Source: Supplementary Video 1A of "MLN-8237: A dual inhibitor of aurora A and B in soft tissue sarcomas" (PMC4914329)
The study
The authors treat sarcoma and other human cancer cell lines with different doses of MLN-8237, a small molecule developed against Aurora A, a kinase acting in mitosis, and examine the cell cycle and cell fate.

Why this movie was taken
To follow individual living cells under the drug. Human HCT116 colon carcinoma cells were transiently transfected with GFP-histone 2B (green, labels chromatin; expression varies between cells) for 24 h, then treated, probably with 0.1 µM MLN-8237 (the companion movie is 1 µM). Imaging began after 18 h of treatment: spinning disk confocal, 20x objective, 14 focal planes 6 µm apart, stated interval 5 min. Single panel. The printed clock runs from 00:00 to 002:00:00, read as days:hours:minutes (48 h); about half the frames appear to be repeats. The green bar at lower left is presumably a scale bar; its length is not given.

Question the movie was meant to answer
What happens to the chromatin and fate of individual cells over time under this treatment?

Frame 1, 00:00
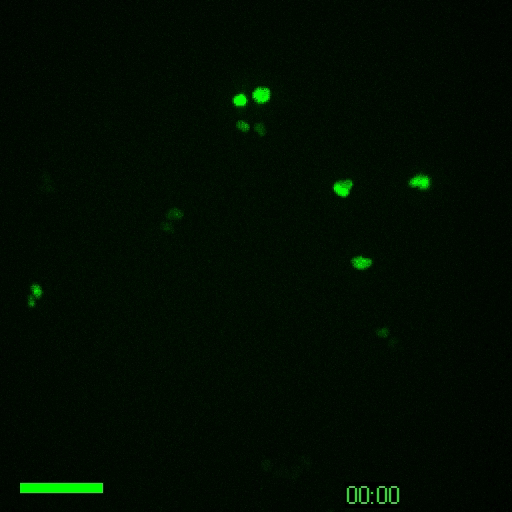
These are HCT116 colon carcinoma cells, seen only through GFP-histone 2B, which is built into nucleosomes and so reports the chromatin; cytoplasm, membranes, spindles and untransfected neighbours are invisible. Normally a cell copies its DNA, condenses it into chromosomes and aligns them on a bipolar spindle, and within about an hour separates them into two equal daughter nuclei. Aurora A supports this by maturing centrosomes and helping build the two spindle poles. MLN-8237 should weaken that step, and at higher doses it can also reach Aurora B, which corrects chromosome attachments and supports cytokinesis. The experiment asks whether each drugged cell divides, stalls, exits mitosis without dividing, or dies.

The cells have already had 18 h of drug, so this is not an untreated baseline. Most labelled chromatin looks like interphase nuclei, with no clear metaphase plate or anaphase pair. Several nuclei lie in close pairs of similar brightness, probably recent sisters or binucleate cells, which chromatin alone cannot separate. Two bright nuclei are lobed or irregular, which would fit an earlier faulty mitosis, though overlapping nuclei could look the same. One small, round, intense nucleus near the upper group may be condensed, or simply express more reporter.

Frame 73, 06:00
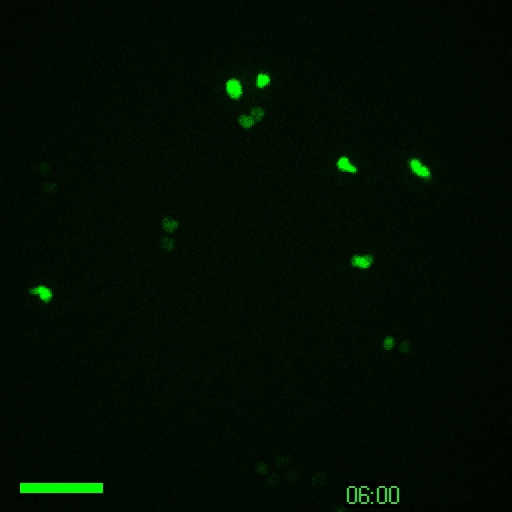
The cells remain alive but yield no clear new pair of daughters. Roughly a third of freely cycling HCT116 cells would be expected to divide in 6 h, so this fits drug-impaired division, although few cells are labelled. The best candidate for a failed mitosis is the lower nucleus of the dim mid-left pair. Its chromatin contracts and brightens from about 03:00, is smallest near 04:00, then spreads to more than twice that area by 05:20 as one dim nucleus. It probably condensed and decondensed without segregating, as in mitotic slippage; nuclear tilt could mimic part of this.

The lone nucleus below the two lobed ones is less clear. It narrows without becoming more intense, throws out a thin, dim strand for about 20 min from 04:10, then broadens into a notched nucleus by 05:00. That is much faster than the 150–200 min prometaphase seen before failed division in drugged U2OS cells [PMC4171625], so nuclear deformation fits as well as a brief failed mitosis.

The two lobed nuclei elongate, and one nearly splits into two lobes, but neither separates into two nuclei. In the upper group, the small intense nucleus enlarges without dividing, while its neighbour turns irregular and then compact, perhaps entering mitosis. The other dim pairs stay together, still either sisters or binucleate cells. No chromatin fragments in the way expected of apoptosis.

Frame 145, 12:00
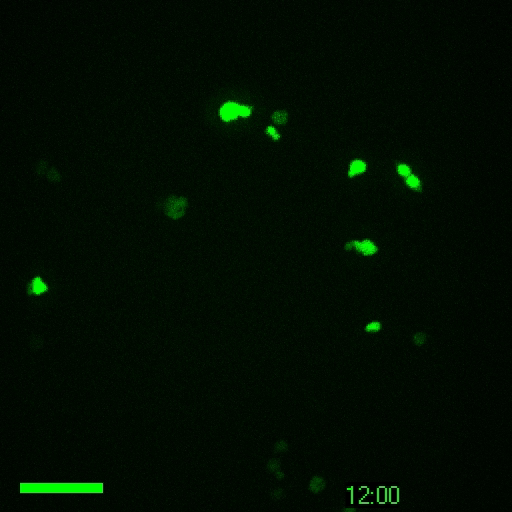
Individual cells are still entering mitosis, but none yields a clear pair of daughters. In the dim mid-left pair, the upper nucleus contracts at about 06:15 to less than half its area, stays compact for two hours, then loosens from 08:15 as one nucleus. This is a good candidate for slippage back to interphase with unsegregated, probably tetraploid chromatin. Its partner slides against it from 08:40, so the large diffuse nucleus at 10–12 h may be both, overlapping. A dim nucleus near the bottom edge becomes a straight bar by 08:40, a possible edge-on plate, holds it for about two hours, then rounds into one broader nucleus without splitting.

Other cells are still condensed. The brighter lower-right nucleus has brightened since about 08:40 and is a short, dense bar at 12:00. Below the upper group, one dim nucleus has just condensed into a small two-lobed bar while its neighbour stays in interphase. Nuclei sharing cytoplasm usually enter mitosis together, so such pairs are probably separate cells; the lower-right pair also drifts apart.

The far-right nucleus becomes two touching lobes that persist for hours, far too slow for anaphase. The lone nucleus extends a dimmer lobe. The upper bright nuclei now overlap, obscuring their outcome. No apoptotic fragmentation is evident.

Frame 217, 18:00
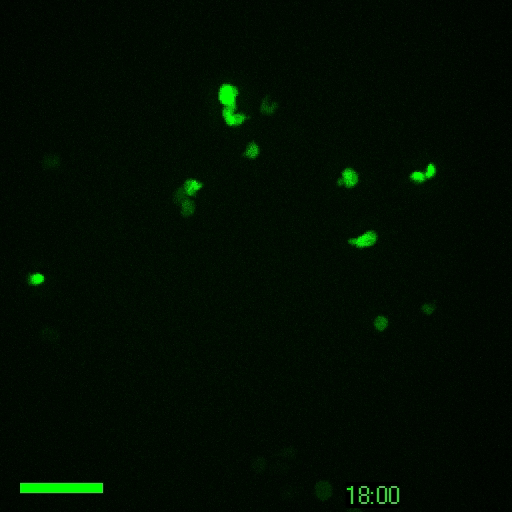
Several cells now leave mitosis without sharing out their chromosomes. Below the upper group, the condensed bar rounds up by 12:30, stays compact until about 14:15, then spreads and dims as a single nucleus. Its dim neighbour condenses from 12:30 to 14:10 and likewise expands, into one lobed nucleus by 18:00. The lower-right bar loosens after 16:15 into one rounder nucleus. In the faint left pair each nucleus compacts in turn for about two hours, and a small nucleus near the bottom does so for about three. None leaves a visible sister. Two to three hours of condensation without segregation resembles the failed mitoses of U2OS cells at high MLN-8237 doses [PMC4171625], so slippage is probable; nuclear envelopes re-forming around unaligned chromosomes could produce the lobes.

The mid-left mass elongates at 14 h and by 15 h holds two brighter bars on either side of a dimmer body. Its total signal changes little between 13:00 and 15:00, so the third body was probably hidden by overlap or split from a lobed nucleus; a division cannot be excluded. The upper bar brightens strongly from 17:10.

The lone nucleus's dim lobe nearly detaches at 14–16 h, then lies against it again, like a bud or micronucleus. A small bud also persists on the left lobed nucleus. The far-left nucleus becomes more compact from about 15 h, perhaps arrested or becoming pyknotic, but does not fragment.

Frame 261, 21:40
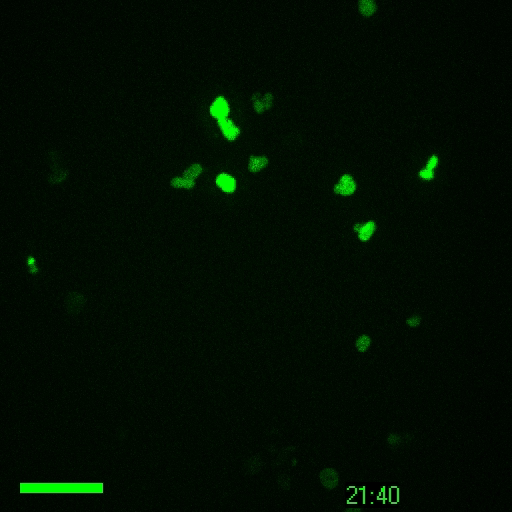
At least one cell has entered mitosis under the drug, while another is probably dying. In the mid-left cluster, the upper chromatin mass stays compact, pulls away from its neighbours by about 19:15 and forms a short bar at 20:00–20:40. By 21:40 it has swollen into a rounded, intense mass with about half as much area again as the bar. No two sets separated, so roughly three hours of condensation may be ending in slippage rather than continuing as arrest. Its total GFP-histone signal rises by more than half from 18:00 to 21:40. Condensation concentrates histone but adds none, so the cell must be gaining reporter or rising into the imaged planes. The dimmer two-lobed chromatin stays behind, so the cluster contains separate cells.

The compact far-left nucleus shrinks further and resolves into a small intense piece and a dimmer one, which makes pyknosis and probable apoptosis more likely than arrest, unless it is drifting out of the imaged planes.

The nucleus below the upper group and the lower-right nucleus remain single and interphase-like, supporting slippage in both. The dim upper nucleus stays lobed and grows, as expected after its failed mitosis. The lone nucleus also stays lobed.

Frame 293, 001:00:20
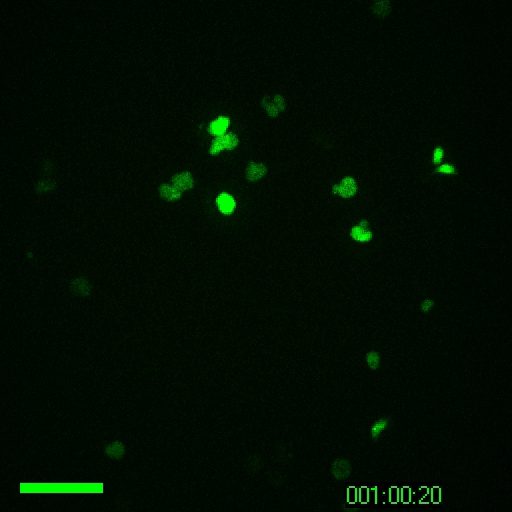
The mid-left cell has not divided, and its chromatin is spreading rather than staying condensed. It remains one rounded, intense mass without plate or anaphase, but by 00:20 on day two it covers about 1.6 times the area of the bar at 20:00. This favours slippage into interphase with unsegregated chromosomes over a checkpoint that still holds; pyknosis should shrink it. The signal is saturated, which hides texture and exaggerates the growth.

The far-left chromatin falls to a faint speck between about 21:30 and 22:30 and does not recover. Pyknosis concentrates histone rather than removing it, so a dying or rounded cell lifting out of the imaged planes explains this better than death alone.

The far-right lobes separate into two small nuclei by about 23:00. This corrects my view of one bilobed nucleus: they may be daughters of an unseen division or two nuclei in one cell. Their hours of contact rule out a normal anaphase here.

The mid-left pair become rounder, broader interphase nuclei. The upper bright nucleus turns compact and angular, then enlarges again without dividing, while its neighbour spreads and becomes lobed. The buds and lobes elsewhere persist, so these abnormal nuclei are stable.

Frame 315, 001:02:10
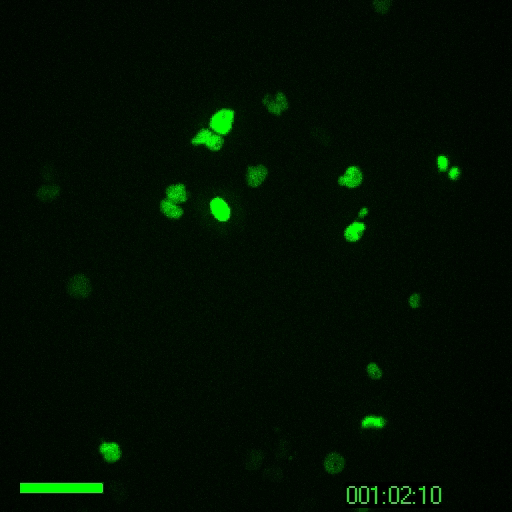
The mid-left chromatin keeps enlarging without dividing. It is now a smoother oval covering about 1.9 times the area of its 20:00 bar, with no chromosome arms, plate or fragments. Slow spreading fits a nucleus decondensing after slippage better than a cell still held in mitosis, although saturation hides its texture.

The bud on the lone nucleus separates by about 01:15 and then stays as a small independent body, while the main nucleus narrows toward it. This is probably a micronucleus or a very unequal nuclear fragment, and a thin chromatin bridge too faint to see may still join them. Its slow separation, without condensation, argues against anaphase.

The lower-left nucleus gains GFP-histone signal at least threefold beyond a field-wide brightening, and its area grows too. Reporter accumulation, or movement into the imaged planes, explains this better than mitotic condensation. In HeLa and U2OS cells, transfected plasmids are expressed only after mitosis [PMC8776997], so it may recently have left one. A slender nucleus at lower right also gains signal and thickens into a bright bar, either a possible plate or a nucleus seen edge-on.

The far-left speck vanishes after 00:40, consistent with drift out of the imaged planes or loss of a dead cell's remains. The far-right nuclei stay separate and round up.

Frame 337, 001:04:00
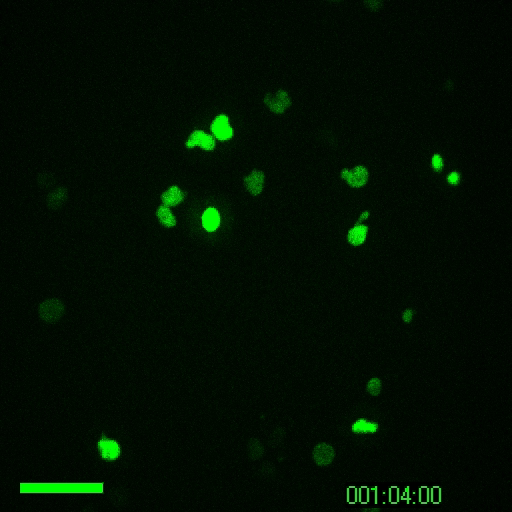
The drugged cells still produce no segregating chromosomes, and the mid-left chromatin now covers about twice the area it had as a bar at 20:00. It turns as a unit and remains one smooth, intense oval without arms, plate or fragments. Continued enlargement supports a single, decondensing nucleus after slippage and argues against both a held mitosis and pyknosis.

The lone nucleus's small body does not look fully independent, as I had suggested: from about 03:05 it lengthens toward the main nucleus, and by 04:00 a thin strand appears to join them. This favours a bud or fragment tethered by a chromatin bridge, probably drawn out as the cell moves.

The lower-right bar persists for almost two hours without splitting. If it is a metaphase plate, anaphase is delayed, but an edge-on nucleus is not excluded. The lower-left nucleus stays bright without clear mitotic progress. The far-right nuclei drift farther apart, which makes separate cells more likely. The other lobed nuclei persist, so misshapen chromatin is compatible with continued survival.

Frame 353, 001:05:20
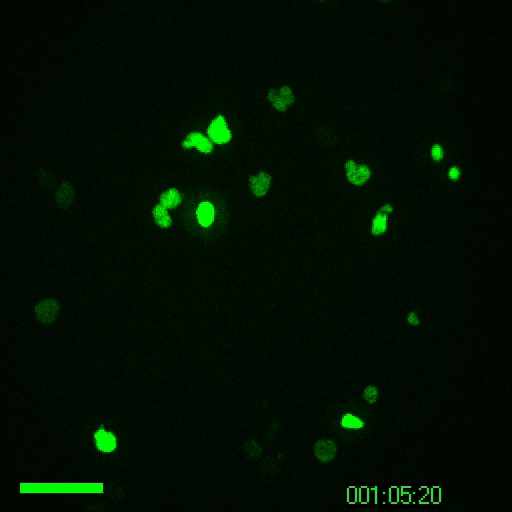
The mid-left cell still keeps its chromosomes together in one nucleus, which has grown to about 2.1 times the area of the 20:00 bar. It stays a smooth, intense oval without plate, anaphase or fragments. This steady growth after a compact phase of about three hours fits slippage and re-entry into interphase, with saturation probably masking the texture.

The lone nucleus travels with its small body, which trails or leads at a constant end while the main nucleus stretches along the same axis; by 05:20 the two nearly touch. Their shared movement supports one cell with a tethered bud or micronucleus. The migration itself suggests an attached, living interphase cell.

The lower-right bar drifts and shortens into a wedge without splitting. This weakens my metaphase-plate reading: a deforming, edge-on nucleus or poorly aligned chromosomes now seem more likely. The lower-left nucleus stays bright with a small protrusion and makes no mitotic progress. The lobed nuclei bend and notch but survive, with no new division or clear death.

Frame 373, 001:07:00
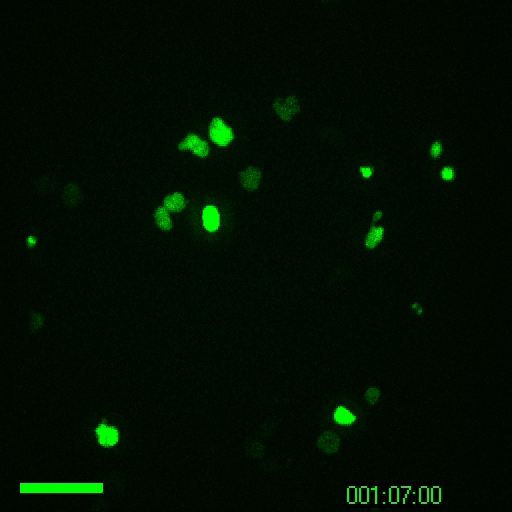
The notched nucleus above the lone cell undergoes a fast chromatin collapse, either a failed mitosis or the start of death. After hours as a lobed interphase nucleus, its chromatin breaks into coarse clumps by 06:10–06:25, forms a thin line with a side strand at 06:45, and is one small, intense body by 07:00. The clumps and line resemble condensing chromosomes and a plate with a stray chromosome. Rotation cannot explain the final size, since a plate shows its full width from any angle, so chromosome collapse or pyknosis is likelier.

The small nucleus at right turns into a ring by 06:25, then a few dim fragments. Chromatin gathering at the nuclear rim before breaking up is typical of apoptosis, so this cell is probably dying.

A small intense body appears at far left from about 05:50, close to where the far-left chromatin vanished, so that cell is probably returning to the imaged planes rather than having been lost. The mid-left nucleus remains a single oval, now more than twice the area of its 20:00 bar. The lower-right wedge rounds and broadens without splitting, further weakening the metaphase-plate reading.

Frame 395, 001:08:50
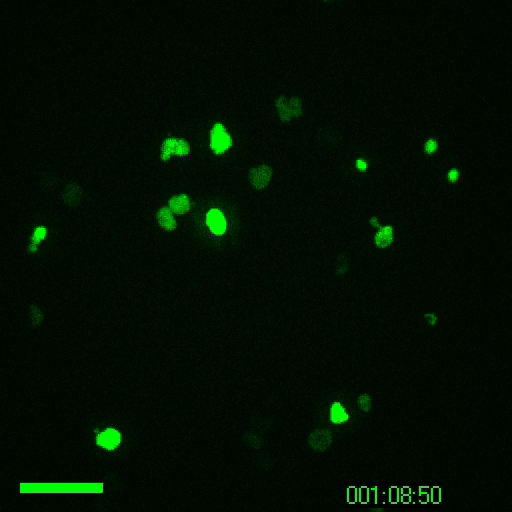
The cell above the lone nucleus is now more likely dead or dying than dividing. After its rapid collapse, its chromatin stays one small, intense body through 08:50, shrinking slightly and losing its side projection. That favours pyknosis over a mitosis with a stray chromosome. The apoptotic candidate at right remains a few dim fragments with no recovery.

The lone nucleus and its small body are now joined by a visible neck of chromatin, clearest from about 07:35, while the main nucleus rounds up. This strengthens the tethered-bud reading: a drawn-out lobe or bridge, probably left by an earlier missegregation.

The mid-left nucleus tilts and broadens to about 2.4 times the area of its 20:00 bar, still without dividing or fragmenting. Its growth supports an undivided interphase nucleus over arrest or pyknosis. At far left, the small body grows and gains a dimmer tail of pieces, perhaps a fragmenting dead cell entering the focal planes. The left lobed nucleus bends into an arch yet remains interphase-like.

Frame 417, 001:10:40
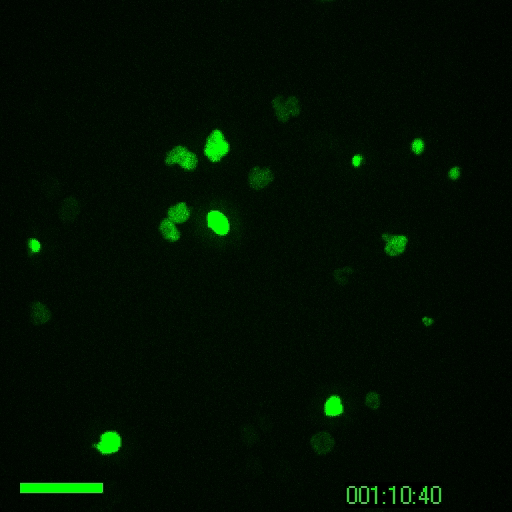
The cells still do not divide, and the mid-left nucleus stays a single smooth oval, now about 2.4 times the area of its 20:00 bar. It tilts gradually, forms no plate and sheds no fragments. An undivided interphase nucleus remains the best reading.

The lone nucleus draws its tethered bud back: the neck shortens until, by 10:40, the bud is a knob on a broader, angular nucleus. This reversibility favours a continuous lobe or bridge over a free micronucleus, with cytoskeletal forces probably reshaping it as the cell moves.

The far-left body loses its trailing pieces and becomes one small, intense remnant, so its earlier growth was not recovery; a shrinking dead cell fits best. The collapsed cell above the lone nucleus stays pyknotic, and the apoptotic fragments at right shrink further. A very dim nucleus below and left of the lone one becomes crescent-shaped, either a deep notch or early chromatin margination. The left lobed nuclei flex but persist in interphase.

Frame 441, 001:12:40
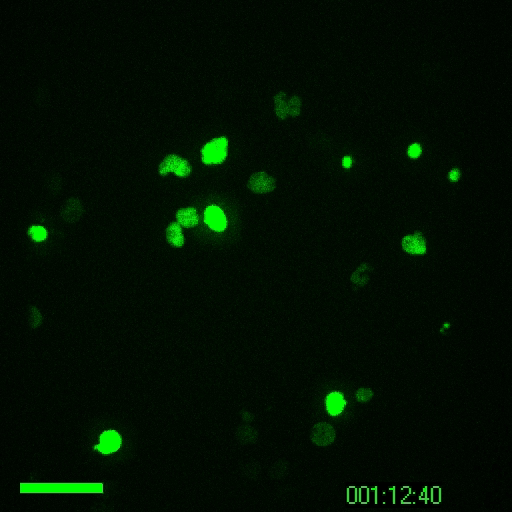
The drugged cells still produce no daughters, and the mid-left nucleus has grown to about 2.7 times the area of its 20:00 bar without dividing. A halo around it has more than tripled since 00:20 and is now well above that around other saturated nuclei. Whether it is unincorporated GFP-histone in the cytoplasm or blur from a brighter nucleus, the cell must hold more reporter than before. That points to a living, synthesizing cell rather than pyknosis.

The lone nucleus travels on and absorbs its knob, becoming a compact, blunt nucleus by 12:40. Unless the bud is now hidden beneath it, this further supports a reversible lobe. The dim crescent nucleus moves the same way and keeps its deep notch without breaking up, so early apoptotic margination now looks unlikely.

The far-left body rounds up and enlarges after about 12:00, which weakens my reading of a steadily shrinking remnant; a dead cell drifting through the focal planes could still explain it. At right, the apoptotic fragments resolve into two small specks, consistent with continued breakdown. The lower-right wedge becomes a smooth oval without dividing, and the other lobed nuclei persist.

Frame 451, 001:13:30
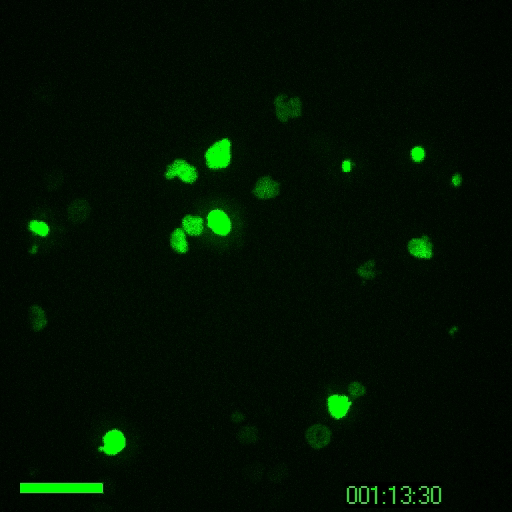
The cells still separate no chromosomes. The mid-left nucleus remains one smooth oval at about 2.7 times the area of its 20:00 bar, with a clear halo, as expected of an undivided interphase nucleus still gaining reporter.

The far-left body changes most. Its round chromatin lengthens into an uneven, two-lobed mass by about 13:05, then a short bar, with a small dim piece emerging beside it. Given its earlier trailing fragments, a dead cell breaking up or tumbling is the likeliest cause. A condensed plate with a stray chromosome would look similar, but no two equal sets move apart.

At lower right, the smooth oval becomes an angular wedge again by about 13:15, as expected of a deformable nucleus rather than a stable metaphase plate. The dim crescent nucleus fills in its notch, further weakening my apoptosis suggestion for it. The apoptotic specks at right fade further, consistent with continuing breakdown, though they may also be leaving focus. The lobed nuclei persist.

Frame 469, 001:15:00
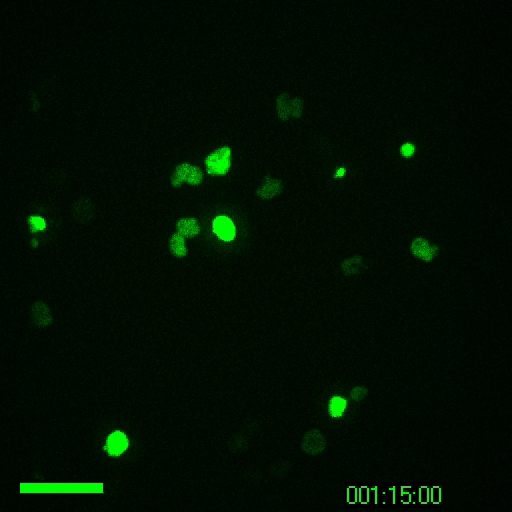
The drugged cells still yield no daughters. The mid-left nucleus turns slightly but has stopped enlarging, remaining one smooth oval more than 2.5 times the area of its 20:00 bar, which fits an undivided interphase nucleus.

The dim nucleus that filled its notch now opens a hole: by about 14:15 its chromatin forms a ring, which persists to 15:00 as the cell migrates. I had played down apoptosis here, and chromatin margination is possible again. Its continued movement and lack of fragments favour a deep fold or ring-shaped nucleus. In other studies, such nuclei can form when chromosomes decondense around unseparated spindle poles, but I saw no such mitosis here.

The lower-right nucleus narrows and becomes smaller without splitting, from turning, contraction or early condensation. The far-left mass changes outline but produces no equal chromosome sets, supporting a dead cell. At right, the apoptotic specks and the nearby small far-right nucleus fade out together, so they have probably left the imaged planes rather than dispersed. The upper bright nucleus dims and shows internal texture; several neighbours fade too, so chromatin decondensation cannot be inferred.

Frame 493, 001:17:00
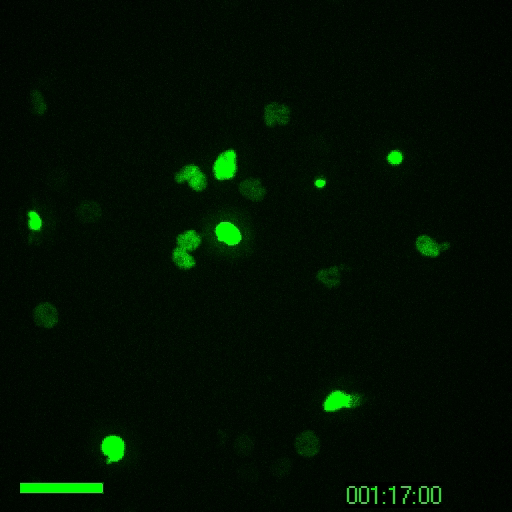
The drugged cells still share out no chromosomes. The mid-left nucleus only tilts and broadens slightly, but its halo is now about four times that at 00:20. Equally large saturated nuclei nearby lack so strong a halo, so this cell has probably accumulated GFP-histone, as a living interphase cell would; blur from a brighter nucleus may add to it.

The lone nucleus pushes out a bud again by 15:20 and keeps it on a thin neck through 17:00. Its return after absorption supports a deformable, continuous lobe rather than a free micronucleus. The ring-shaped nucleus migrates on as an open C, with a faint piece now beside it; that could be a bud, but slow apoptotic breakup is not excluded.

At lower right, a small dim nucleus meets and slides against the bright one, which lengthens without splitting; two crowded cells explain this better than division. The upper bright nucleus becomes narrower and brighter, but it has compacted reversibly before, so mitotic entry is uncertain. The small pyknotic bodies stay condensed.

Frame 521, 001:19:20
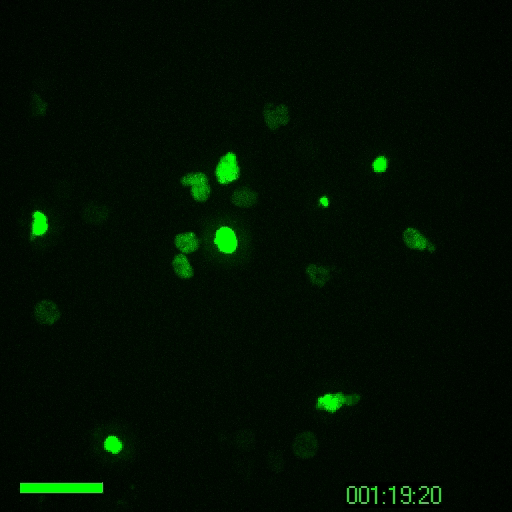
Two more drugged cells change their chromatin abruptly, and neither separates it into daughters. The lower-left nucleus, bright and interphase-like for many hours, stays broad until about 18:35, then contracts by 19:20 into a much smaller, smooth, intense sphere and loses its protrusion. Such rapid, near-uniform shrinkage suggests pyknosis, although mitotic condensation could begin similarly. The faint halo may be GFP-histone in a rounded cell, or blur.

The bright lower-right nucleus compacts by 18:10, becomes a spiky cluster at 18:35 and a jagged bar at 18:55, then a clumped mass. The projections resemble condensed chromosome arms that cannot align, as expected of a faulty spindle, but apoptotic collapse is also possible. Its dim neighbour overlaps it and confuses the outline.

The mid-left nucleus remains a single large oval without dividing. The paired nuclei beside it separate slightly while staying interphase-like. The lone nucleus keeps its bud, and the ring-shaped nucleus partly closes its hole, weakening the case for apoptosis there.

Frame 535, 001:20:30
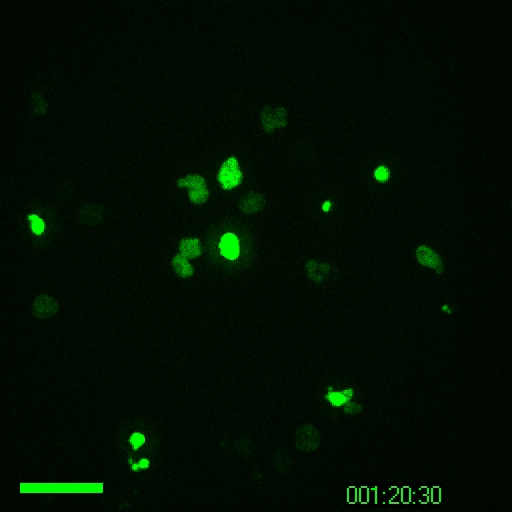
The lower-left cell is now dying by apoptosis: its chromatin, a smooth shrunken sphere at 19:20, pinches into two by 19:30, separates into unequal round bodies by 19:45, and the smaller one breaks into pieces by 19:55. The separation is as fast as anaphase, but no plate came first, and unequal spheres that keep fragmenting and shifting are not daughter chromosome sets. Caspase-driven chromatin condensation and nuclear breakup probably underlie this. It supports my pyknosis reading over mitotic condensation, although death from a brief, unseen mitotic entry remains possible.

The lower-right cell keeps its chromatin jagged and compact, with projections but no segregation; its dim neighbour slides clear, so that piece is not a daughter. Unaligned chromosomes or early apoptotic collapse both still fit.

The mid-left nucleus, still one large oval, is slightly indented but unbroken. The upper bright nucleus becomes broader and textured, arguing against mitotic entry. The lone nucleus draws its bud in again, while specks reappear beyond it near where the apoptotic fragments faded, probably those remains returning to view.

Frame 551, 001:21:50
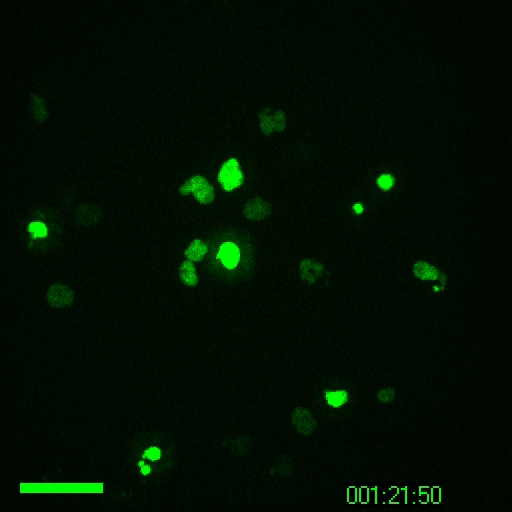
The lower-right cell fails to divide in this interval, and its chromatin contracts further. The projections draw in, leaving a dense, flat-topped wedge by 21:50, about three hours after its spikes appeared. Unaligned chromosomes clumping in an arrested mitosis could do this, but progressive smoothing shifts the balance somewhat toward death. Its dim neighbour moves well clear, confirming a separate cell.

The mid-left nucleus shows a small pointed projection from about 21:10. On so large an undivided nucleus a local nuclear bleb is the simplest explanation. The apoptotic bodies at lower left draw closer together, while the far-left mass becomes blocky with faint pieces around it.

The bright speck I called debris beyond the lone nucleus moves up beside it by 20:55, and a dim tail curves toward it by 21:50. A tethered micronucleus is now possible, although the cell may have met or engulfed a dead neighbour's fragment. The ring-shaped nucleus keeps its hole without breaking up.

